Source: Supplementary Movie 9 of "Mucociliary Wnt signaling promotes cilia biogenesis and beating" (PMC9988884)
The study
The authors use the ciliated skin of Xenopus tropicalis embryos to ask whether Wnt signalling acts in motile cilia, using morpholino knockdown, drugs and recombinant proteins. Embryos laid on agarose can glide by the beating of their epidermal cilia, and this is used as a read-out of cilia function.

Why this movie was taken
It is one of a set of tracking movies comparing morpholino and drug conditions. The embryos were injected with a morpholino against the Wnt co-receptor lrp6 and treated with okadaic acid (OA), a phosphatase inhibitor used here against protein phosphatase 1; per the methods, 10 nM from stage 26 to 32. Ten anaesthetised embryos lie on a 1% agarose gel, imaged in greyscale at low magnification, one image per second for 20 images (clock 00:00 to 00:19). The coloured dots and lines are manual tracks added by the authors, not fluorescence; colours only separate individuals. Single panel, no scale bar.

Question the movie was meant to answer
How, and how far, does each lrp6 morphant embryo move over the gel after OA treatment?

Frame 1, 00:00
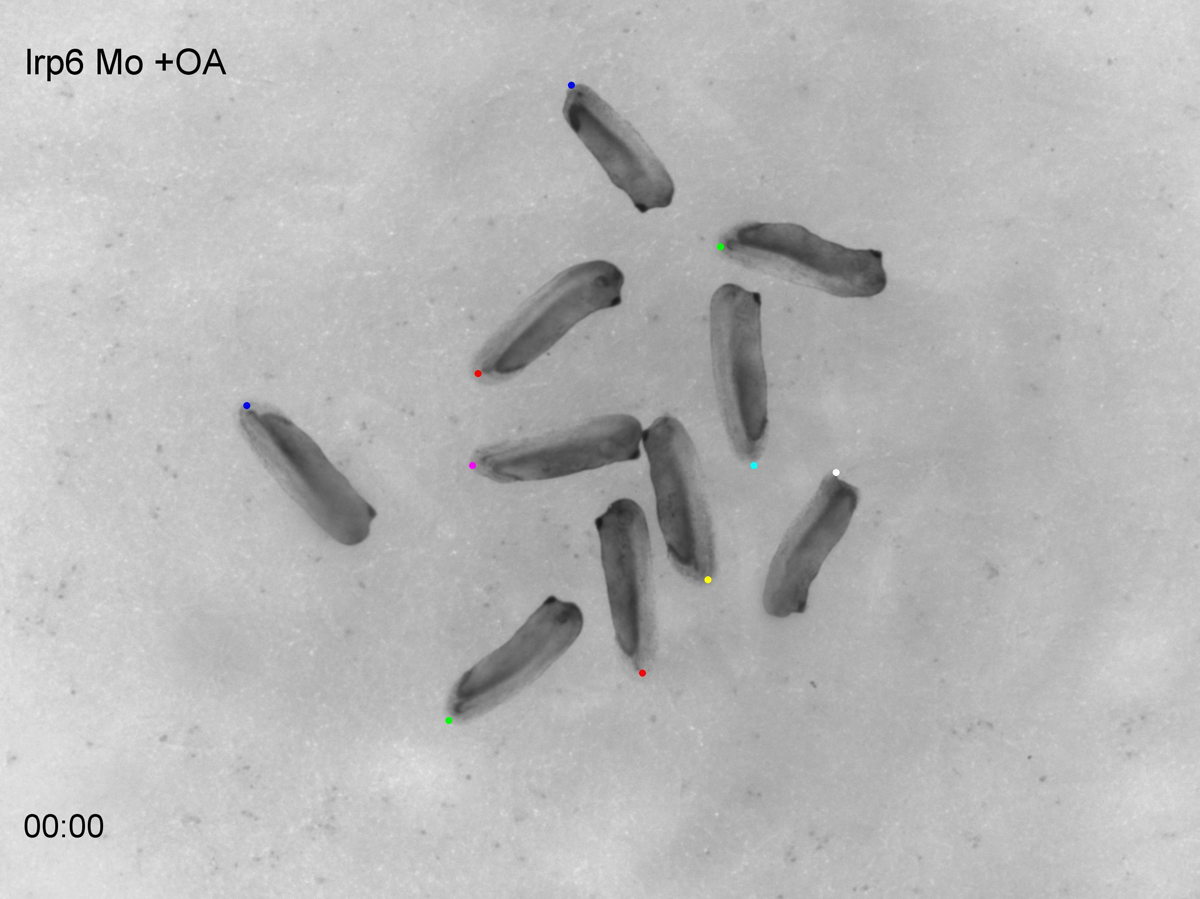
Ten tailbud-stage Xenopus embryos lie on their sides on agarose, each able to act as a small cilia-driven vehicle. Their skin normally carries scattered multiciliated cells, each with many motile cilia, among mucus-secreting and other epidermal cells. In normal embryos of this age, dynein-powered, aligned strokes drive fluid over the skin broadly from head to tail, and the reaction pushes the body head-first. Anaesthesia should silence the trunk muscles, so sustained gliding would report net ciliary thrust, though not the beat of any single cilium, which is far too small to see here.

The experiment asks whether thrust survives when the Wnt co-receptor Lrp6 is depleted and a phosphatase, intended to be PP1, is inhibited. Because okadaic acid inhibits PP2A and PP5 more readily than PP1 in vitro (PMC5128750), the drug alone cannot name the enzyme.

Nine embryos are grossly well patterned, with a dark cement gland marking the head end and a pale fin around the tail, so severe axial failure is not an obvious confound. One shorter embryo has a cement gland but a blunt, bent tail end. The embryos point in different directions, and the tracking dots sit at the tail tips with no path yet. Two embryos meet head to head and may obstruct or stick to each other. One still image cannot reveal whether their cilia are beating.

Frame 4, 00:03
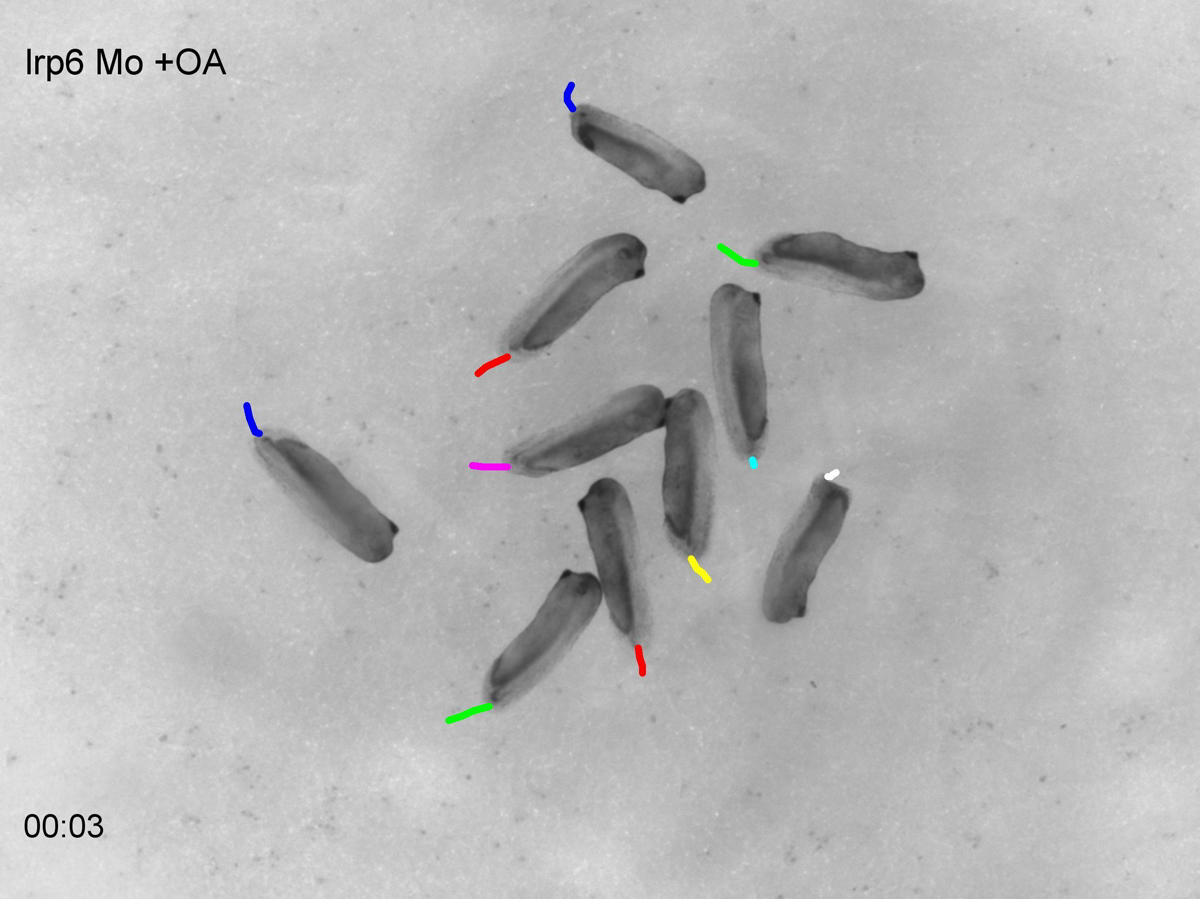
Most of these embryos generate net ciliary thrust: eight of ten glide head-first, their mid-bodies advancing by about a tenth to a fifth of a body length in three seconds. Their trunks do not bend, which argues against swimming, and they travel in different directions at once, which argues against a shared current. Their multiciliated cells therefore probably beat with enough head-to-tail alignment to push mucus and fluid backward. Pace is fairly even except in the embryo next to the uppermost one, which halves its speed in the third second with nothing visible in its way.

One embryo holds its place, its tiny track looking like marker adjustment, and the blunt-tailed one barely creeps forward. Weak or poorly aligned beating, or adhesion to the gel, could explain either. The uppermost embryo swings about 20 degrees dorsally as it advances, suggesting uneven thrust or drag. The head-to-head pair moves on together while folding at the contact, from roughly a right angle to about 70 degrees, so contact redirects them without stopping them. Another embryo has just run into a neighbour's flank, having already begun to turn ventrally before they touched.

Okadaic acid may be relieving excess phosphatase activity caused by Lrp6 loss, but rescue cannot be judged without untreated morphants.

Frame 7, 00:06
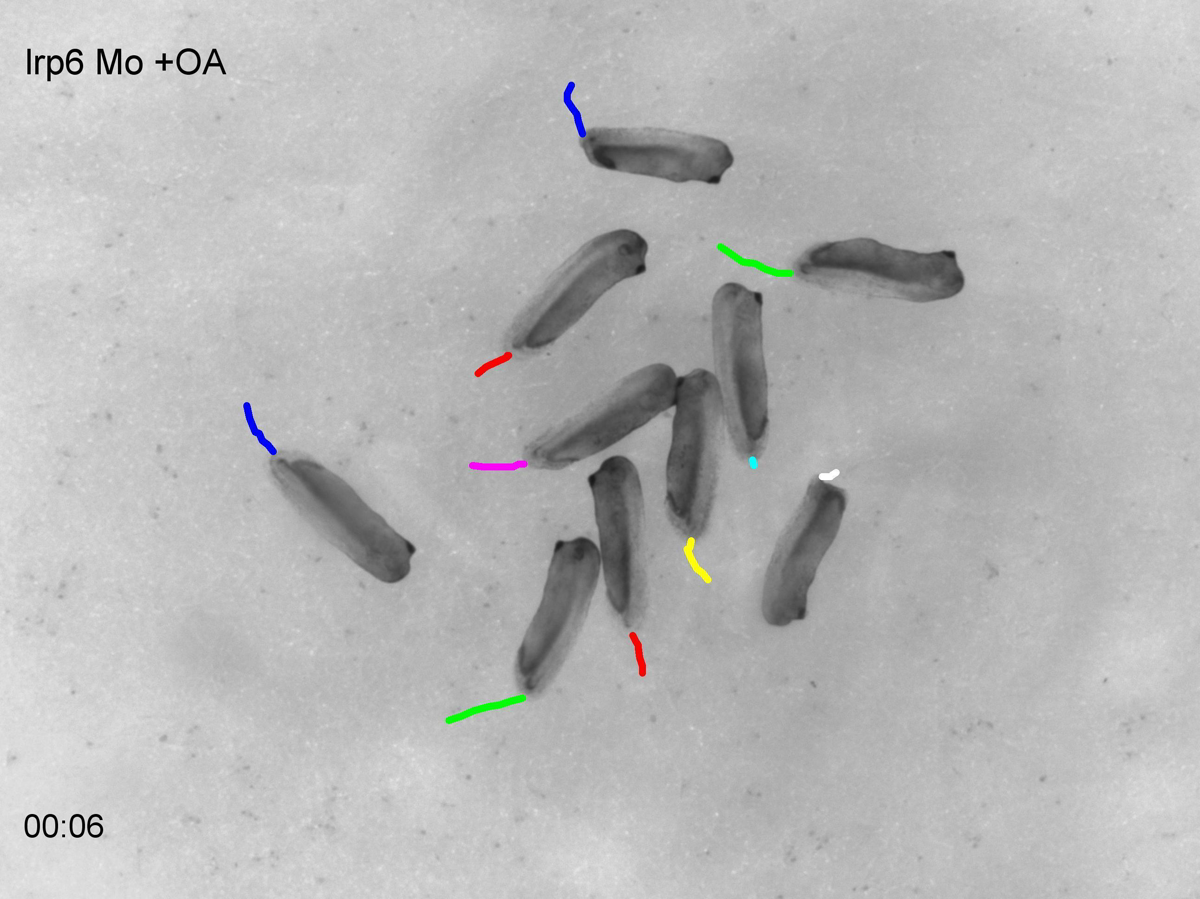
Seven embryos keep producing head-first thrust, but an eighth has stopped. The embryo next to the uppermost one, already slowing at 00:03, is stationary from about 00:04, although nothing visible blocks it. Having just moved, it cannot lack working cilia, so its skin has probably caught on the gel or mucus, or its beat has weakened.

The freely gliding embryos cover about a seventh to a quarter of a body length with straight trunks, so their ciliary drive is persistent. The uppermost embryo swings another 20 degrees or so toward its dorsal side, which suggests a lasting asymmetry in thrust or drag.

Contact mostly steers the others. The embryo that hit a neighbour's flank turns ventrally nearly twice as fast as before contact, and now lies about 25 degrees from parallel. The struck neighbour is shoved sideways and turned back about 7 degrees, yet keeps moving forward, so one embryo's thrust deflects another. The head-to-head pair advances more slowly, one partner reaching the motionless embryo's flank. That motionless embryo and the creeping one remain nearly static, so propulsion is uneven under the same treatment.

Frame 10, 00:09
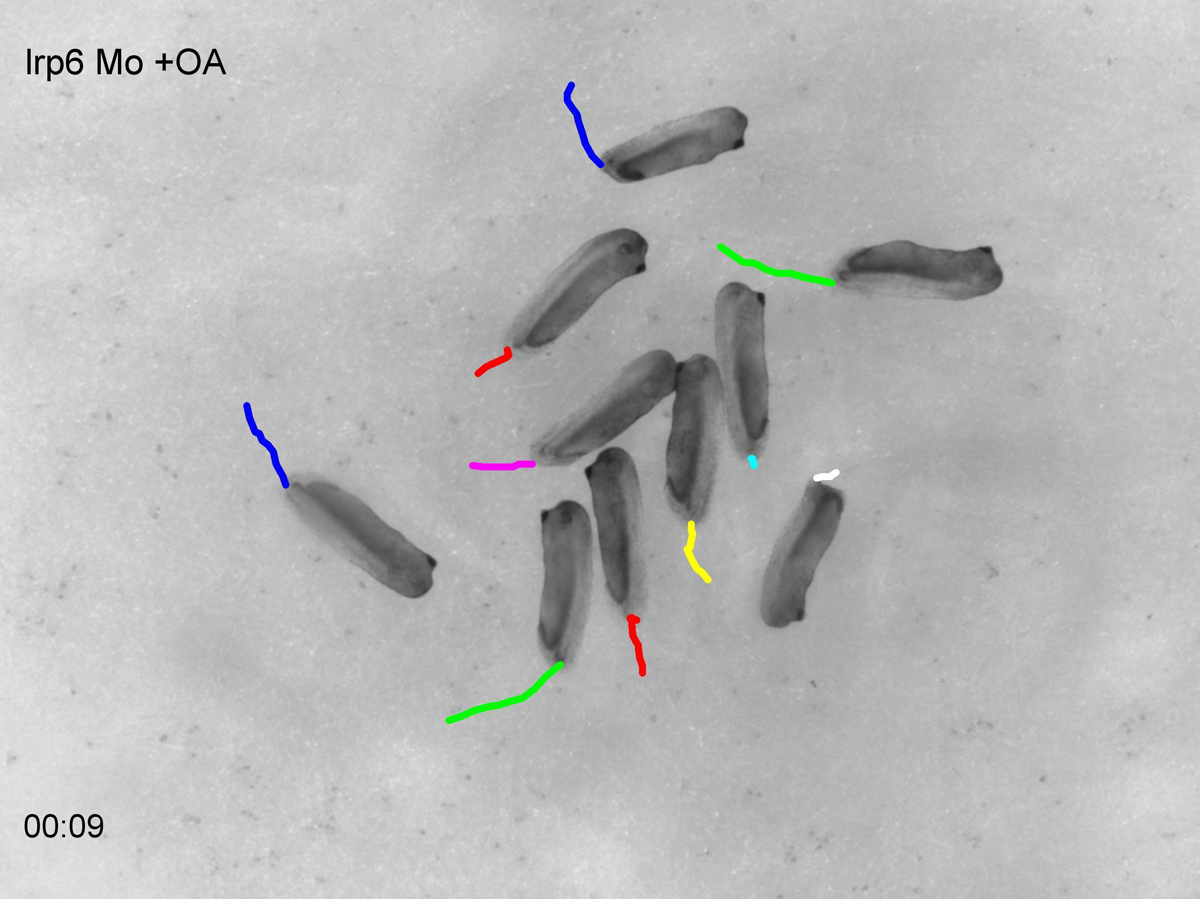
Ciliary drive persists but becomes more unequal. The two unobstructed gliders still advance head-first without trunk bending, by nearly a quarter and about a seventh of a body length. The uppermost embryo keeps pivoting: its head swings dorsally and its tail ventrally by about 26 degrees, while its mid-body advances only about an eighth of a length. That is net torque, probably from uneven ciliary thrust or patchy grip on the gel, and it means its tail-tip track overstates its forward travel.

The embryo that hit a neighbour's flank glides a fifth of a length, close to the fastest free pace, as it turns ventrally to within about 8 degrees of parallel with that neighbour. The head-to-head pair and the neighbour make only about a twentieth to a tenth of a length, probably slowed by contact and shared mucus.

The stalled embryo stays stalled, and the creeping one barely shifts. The motionless one is nudged by the pair sliding along its flank: its head end is pushed aside by about a degree while its tail end stays put. It is therefore held rather than carried, which favours adhesion near the tail without excluding weak cilia.

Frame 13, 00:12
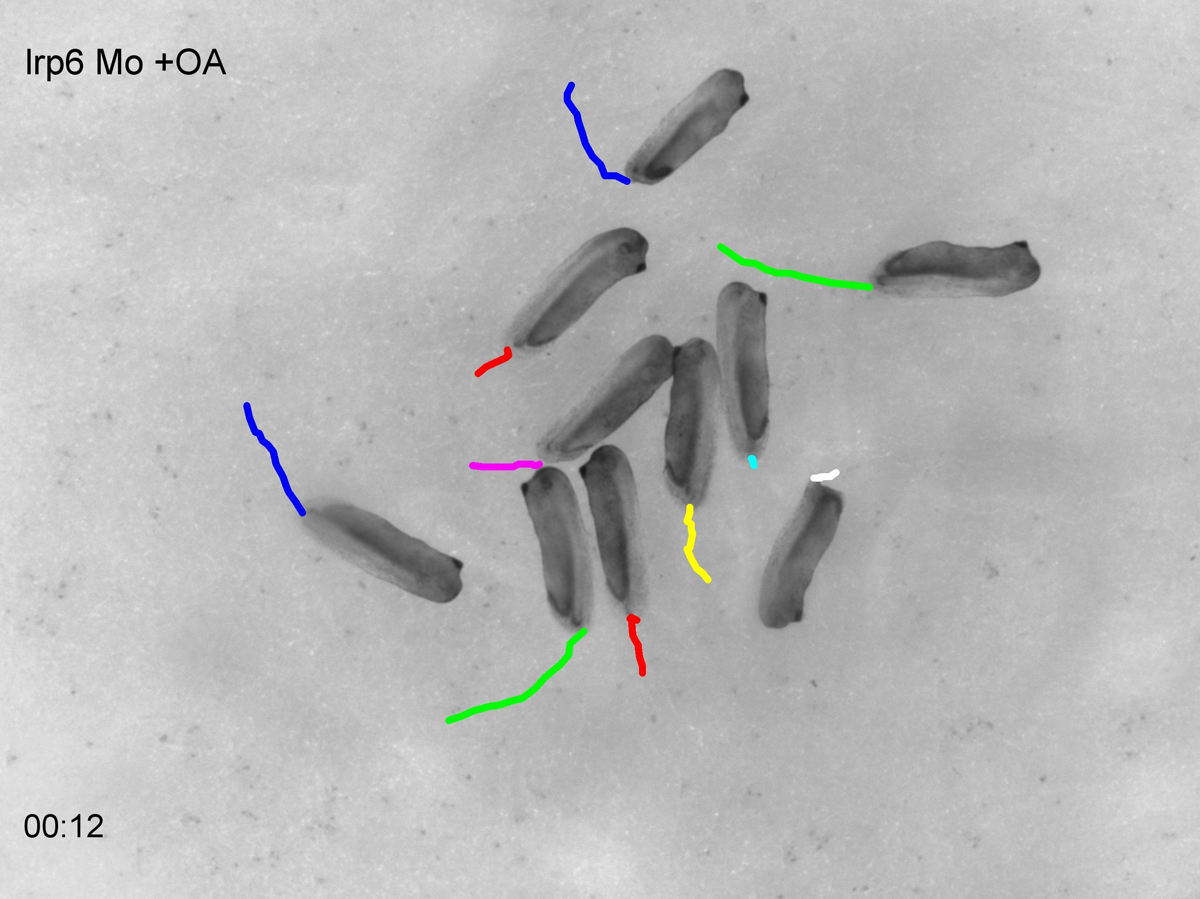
Ciliary thrust continues in the unobstructed animals, while crowding holds back others. The isolated gliders cover about a sixth and nearly a quarter of a body length, the slower one now veering ventrally by about 10 degrees. The uppermost embryo swings its head dorsally another 25 degrees or so and advances its mid-body only about an eighth of a length, so its turning torque is persistent.

The embryo that struck a neighbour's flank still advances by about a fifth of a length, and at 00:11 its ventral turn carries it through parallel with that neighbour and just past. Collision alone does not explain this turn, which began before contact and outlasts the push at the head; uneven thrust is probable, though tail contact could also lever it round. The neighbour has nearly stopped just short of the head-to-head pair, probably through obstruction or shared mucus. The pair still moves forward, one partner by about a tenth of a length and the other by rather less, so cilia keep working under load.

The stalled and creeping embryos show no recovery, and the motionless one is only tilted slightly further by the passing pair, which fits lasting adhesion or weak thrust.

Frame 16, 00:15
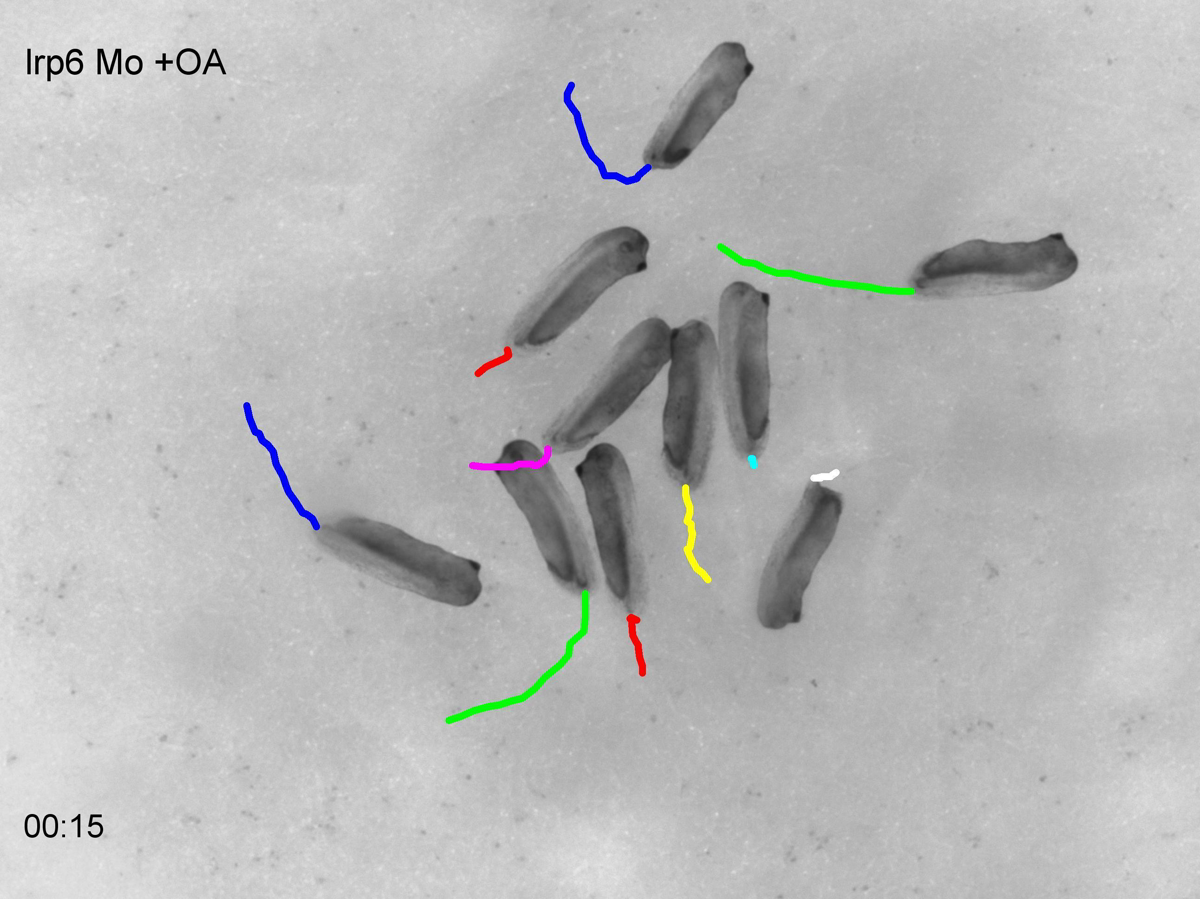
The skin still produces head-first thrust in the free animals, though not equally. The fastest glider covers nearly a quarter of a body length, while the other manages only about a tenth and keeps veering ventrally: its speed roughly halves just after 00:12 and is already climbing back by 00:15. With no neighbour in its way, its beat may have fluctuated or its drag on the gel briefly risen. The uppermost embryo turns dorsally only about 10 degrees and its mid-body advances about a seventh of a length, so its torque has eased while its forward drive has not.

The embryo that struck a flank keeps its pace and ventral turn, although its head reaches a pair member's tail. The head-to-head pair shifts together by about a tenth of a length, roughly along one partner's axis. The other moves nearly as much sideways as forward while it goes on turning, suggesting mechanical coupling, perhaps through mucus or cement-gland contact.

The blocked neighbour has now essentially stopped, and the stalled and near-static embryos show no recovery.

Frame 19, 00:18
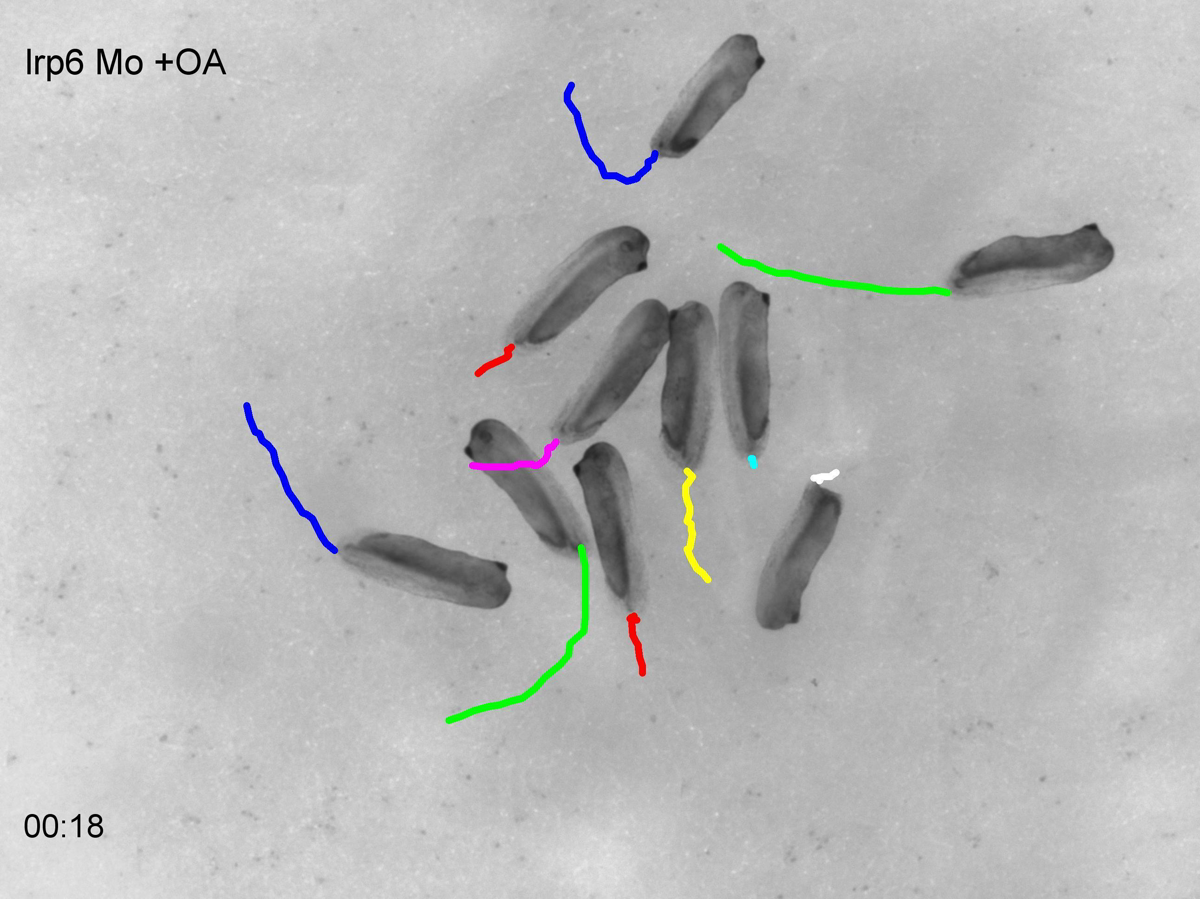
Ciliary thrust still drives six of the ten embryos, with strength and direction varying between animals. The fastest glider advances nearly a quarter of a body length again, still curving gently ventrally; its tail tip is now about 1.4 lengths from its start. The slower isolated glider is back to about a sixth, so its earlier slowing was probably fluctuating beat or drag rather than progressive failure. The uppermost embryo has stopped turning and makes only about a twelfth of a length, so its forward drive has weakened or its drag has risen.

The embryo that struck a flank keeps its pace and turns ventrally another 12 degrees or so, its head sliding clear of the pair member's tail. The pair again advances about a tenth of a length along one partner's axis, strengthening the case for mechanical coupling.

The "blocked" neighbour stays still although the pair is drawing away, so adhesion or weak thrust now seems likelier than obstruction. The other three barely move. Whether okadaic acid restored the motion still needs untreated morphants.

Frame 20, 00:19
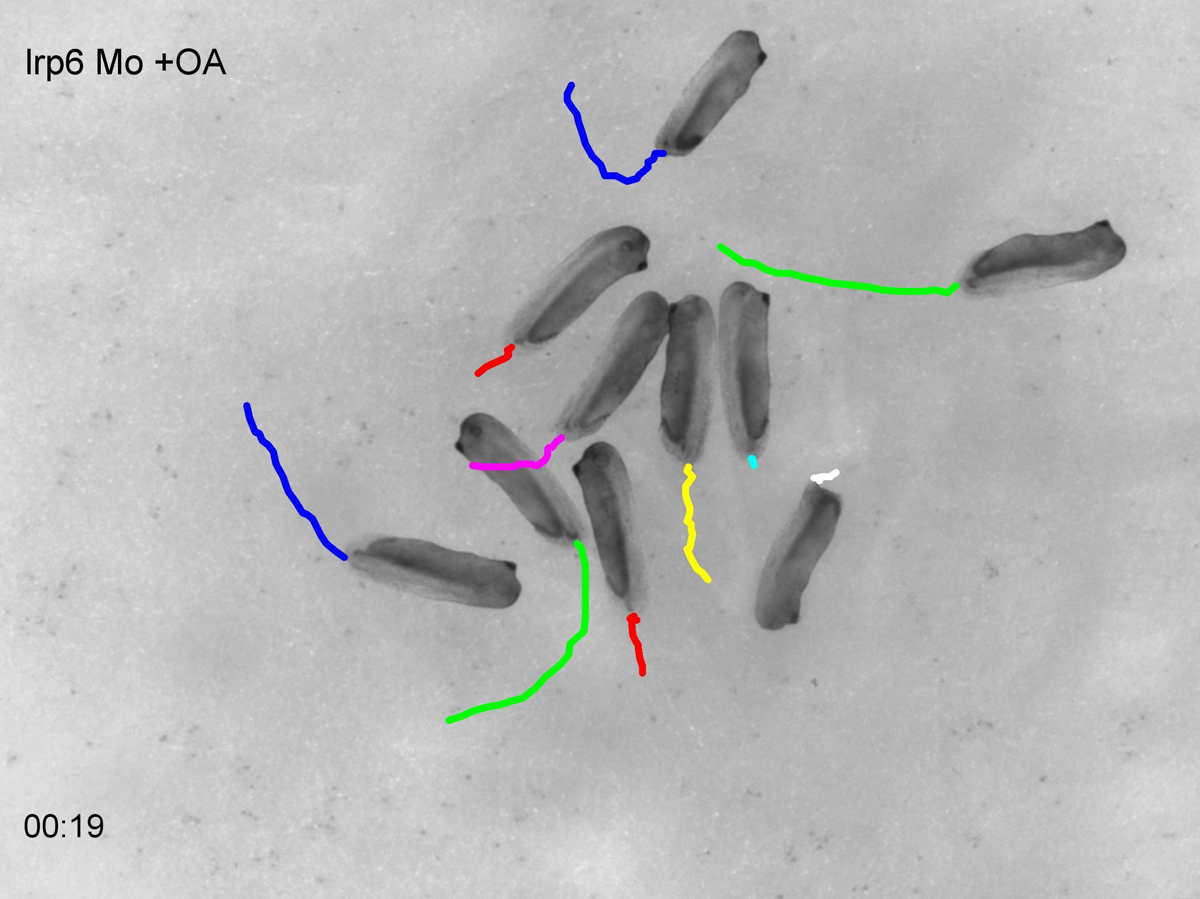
Six embryos are still powered by their ciliated skin as the movie ends, and four stay put. In this last second, the fastest glider and the embryo that struck a flank advance head-first by about a fourteenth of a body length and the other isolated glider by about a twentieth, with no trunk bending. The uppermost embryo only creeps. The pair moves on together by about a twenty-fifth of a length, much as before, so their contact still transmits force.

Over 19 seconds, tail tips end from almost nothing to about 1.4 lengths from their starts, with a median near 0.6. Most of these morphants therefore have working, usefully aligned cilia after okadaic acid. In the companion movies, ten DMSO-treated lrp6 morphants have a median of only about 0.1 and ten control-morpholino embryos about 1.0. That comparison supports a substantial, perhaps partial, rescue and fits the idea that excess phosphatase activity suppresses beating when Lrp6 is low. PP2A inhibition could contribute, and each movie holds only ten animals. The static animals may differ in dose, beat or adhesion.

